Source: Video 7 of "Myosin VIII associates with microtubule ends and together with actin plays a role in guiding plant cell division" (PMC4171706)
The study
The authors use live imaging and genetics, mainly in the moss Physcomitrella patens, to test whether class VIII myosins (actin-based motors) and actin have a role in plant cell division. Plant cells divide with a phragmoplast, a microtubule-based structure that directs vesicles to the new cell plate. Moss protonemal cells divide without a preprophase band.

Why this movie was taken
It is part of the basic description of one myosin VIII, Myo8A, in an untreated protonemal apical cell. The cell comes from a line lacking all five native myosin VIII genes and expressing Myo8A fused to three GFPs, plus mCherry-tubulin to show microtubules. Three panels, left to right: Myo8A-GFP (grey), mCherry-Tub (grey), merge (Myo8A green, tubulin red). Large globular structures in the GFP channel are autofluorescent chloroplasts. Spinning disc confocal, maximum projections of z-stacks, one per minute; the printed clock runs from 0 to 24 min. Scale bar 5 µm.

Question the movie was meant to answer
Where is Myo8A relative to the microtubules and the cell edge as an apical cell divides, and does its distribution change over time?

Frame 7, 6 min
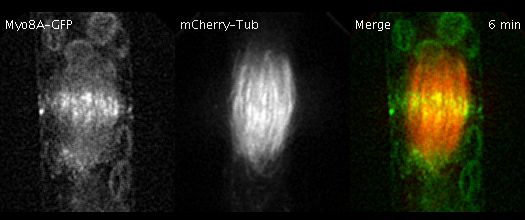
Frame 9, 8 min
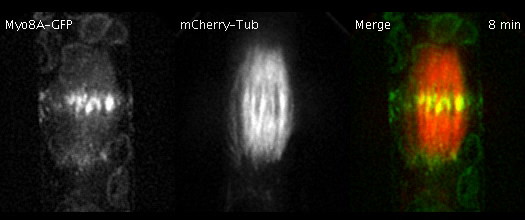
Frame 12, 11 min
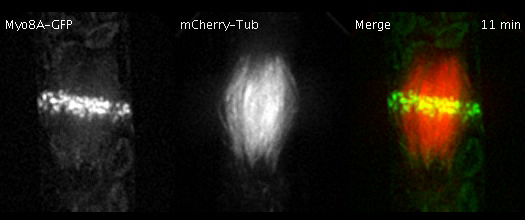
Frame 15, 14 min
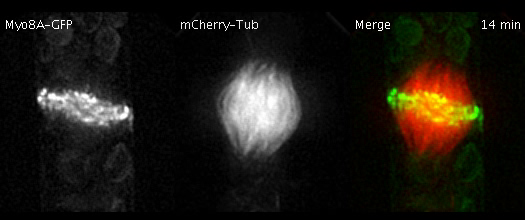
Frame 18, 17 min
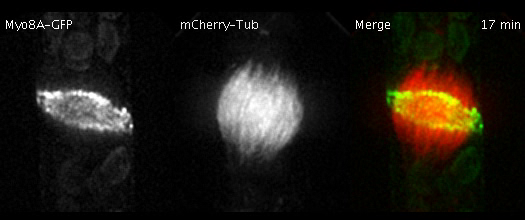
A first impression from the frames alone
Cortical Myo8A site is repositioned: the two edges shift in opposite directions as the ring tilts. Seen: at 6-8 min the edge spots on the two sides are roughly level. From about 10 min one side moves toward one end of the cell and the other side the opposite way, until the ring is clearly oblique at 17-20 min and then nearly steady. The side walls do not move. Known: a cortical division site is usually treated as a fixed landmark that the phragmoplast grows toward. Inference: this site is plastic while the phragmoplast expands, either because Myo8A slides along the cortex, because new Myo8A is recruited at shifted positions, or because the array drags its own target. That would make guidance mutual rather than one-way.

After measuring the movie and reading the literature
Early myosin spots at cell edge get moved
In one of three dividing moss tip cells examined, the first faint myosin VIII spots on one side wall lay about 3 µm from where the tilted division ring finally attached, so there the early spots did not mark the attachment point; the cause of the shift was not tested.

What cannot be tested comes first: without photobleaching, ablation or raw stacks, neither the cause nor the direction of this shift can be decided, and the full pattern did not repeat. A clear relocation is seen on 1 of 2 walls in 1 of 3 apical cells.

A moss apical cell divides without a preprophase band, so does early cortical Myo8A mark a fixed destination? On the right wall of Video 7 it does not. Spots at y 99-103 at 7-9 min give way, minute by minute, to signal at y 123-124 by 21-24 min, 2.8-3.5 µm lower. From the 6 min spots (y 109-110) the shift is nearer 2 µm, because the sparse signal first jumped upward. At 7-10 min the final footprint is at background (z 0.3-0.8) and the early one occupied (z 3-8); by 16 min this has reversed. A maximum projection keeps all imaged planes, so the reader's own refutation fails on this side. The left patch already covers its final site and is mainly trimmed, so 'opposite movement' is true of centroids but only one side truly relocates.

The Video 7 midzone is already tilted (4.1, s.e. 0.8 deg) while the edges are level (-1.4, s.e. 1.2), and the edge fits best as lagging 1-2 min, weakly. In the Video 8 control cell edge signal becomes clear only after the midzone tilts. I infer that Myo8A exchanges at the cortex and builds up where the tilted array meets it. Several measurements oppose this: tubulin lean is near 0 at 7-8 min; edge tilt exceeds midzone tilt at 12, 16 and 18 min; in the LatB cell edge tilt exceeds midzone tilt at 11-13 min; and the right-hand shift happens largely while the bulk tubulin edge is 1.4-2.6 µm from the wall. Mutual guidance is therefore neither shown nor excluded, and the early spots may not be a division-site pool at all.

In the LatB cell, edge tilt grows about 5 deg but both edges move the same way. One branching cell and one BY-2 cell show static sites; the late-stage cells of Video 12 look settled.

The paper says apical cortical Myo8A is later and 'significantly more dynamic' than in branching cells and reports many oblique plates in this line, but does not plot the shift. The nearest opened relative is maize TAN1, recruited de novo by misplaced phragmoplasts. What remains new is one measured relocation, in one cell.

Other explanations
1. The early edge spots are cytoplasmic or peripheral-microtubule-end Myo8A near the wall, not a division-site pool, so nothing was repositioned; about 25%. For: few spots that jump between 6 and 7 min; the text of Fig. 8 and the Fig. 10 model place Myo8A on peripheral microtubule ends. Against: at 7 min the spots sit at the wall, at least 1.6 µm beyond the bulk tubulin edge, and Fig. 5C labels edge signal at 8 min as cortical accumulation. Not separable without a membrane marker.
2. Sliding along cortical actin, or mutual pulling between array and cortex; about 15%. For: staircase on the right wall; Myo8A moves on cortical actin at 0.65 µm/s; edge tilt equals or exceeds midzone tilt in some frames. Against: edge tilt still grows in one LatB cell, so actin is not needed there. 1-min frames cannot separate sliding from turnover.
3. Projection artefact; under 5% for the right wall: a maximum projection keeps every imaged plane, yet the final right footprint is at background at 7-10 min. Caveat: planes outside the stack are unknown. Open for the left wall, where footprints overlap. Depth tilt opens the ring from about 13 min and broadens both edges.
4. Drift or specimen rotation; under 3%: edges move in opposite directions while the walls stay upright by eye.

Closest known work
Nearest opened: PMC11234383 (Uyehara 2024, maize TAN1; passages): a division-site protein is recruited de novo from the phragmoplast to aberrant plate fusion sites, independent of the preprophase band. Same: the array sets a cortical mark. Differs: TAN1 trails the phragmoplast after it touches the cortex (22/22 cells), in mutants or treated cells.
PMC4171706 (source, opened): same cell; calls apical cortical Myo8A late and dynamic; no displacement measured.
PMC9072379 (Kozgunova 2022, Physcomitrella TPX2; passages): spindle motility shifts the division site in gametophore cells. Differs: no cortical marker tracked in the passages read; no spindle motility in protonema.
PMC9614452 (POK1 lost from the division site in tan1 air9; abstract only): loss, not relocation.
Left as new: only the measured 2-3.5 µm relocation of an early Myo8A signal on one wall of one untreated apical cell, before the bulk array reaches that wall.

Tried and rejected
Projection-sharpness (Radon) angle of microtubules: recovers known 10 deg rotations but is unstable from 11 min (-4 to 30 deg), not used late. Midzone per-column centroid fit: inflated to 25-29 deg late by unequal ring brightness, replaced by the contour midline. Wall-angle fit: threshold-sensitive, discarded. First Video 8 edge windows: chloroplasts contaminated the control cell and the LatB left wall was missed; redone, with values before about 10 min still unreliable. Mutual guidance: not testable here.

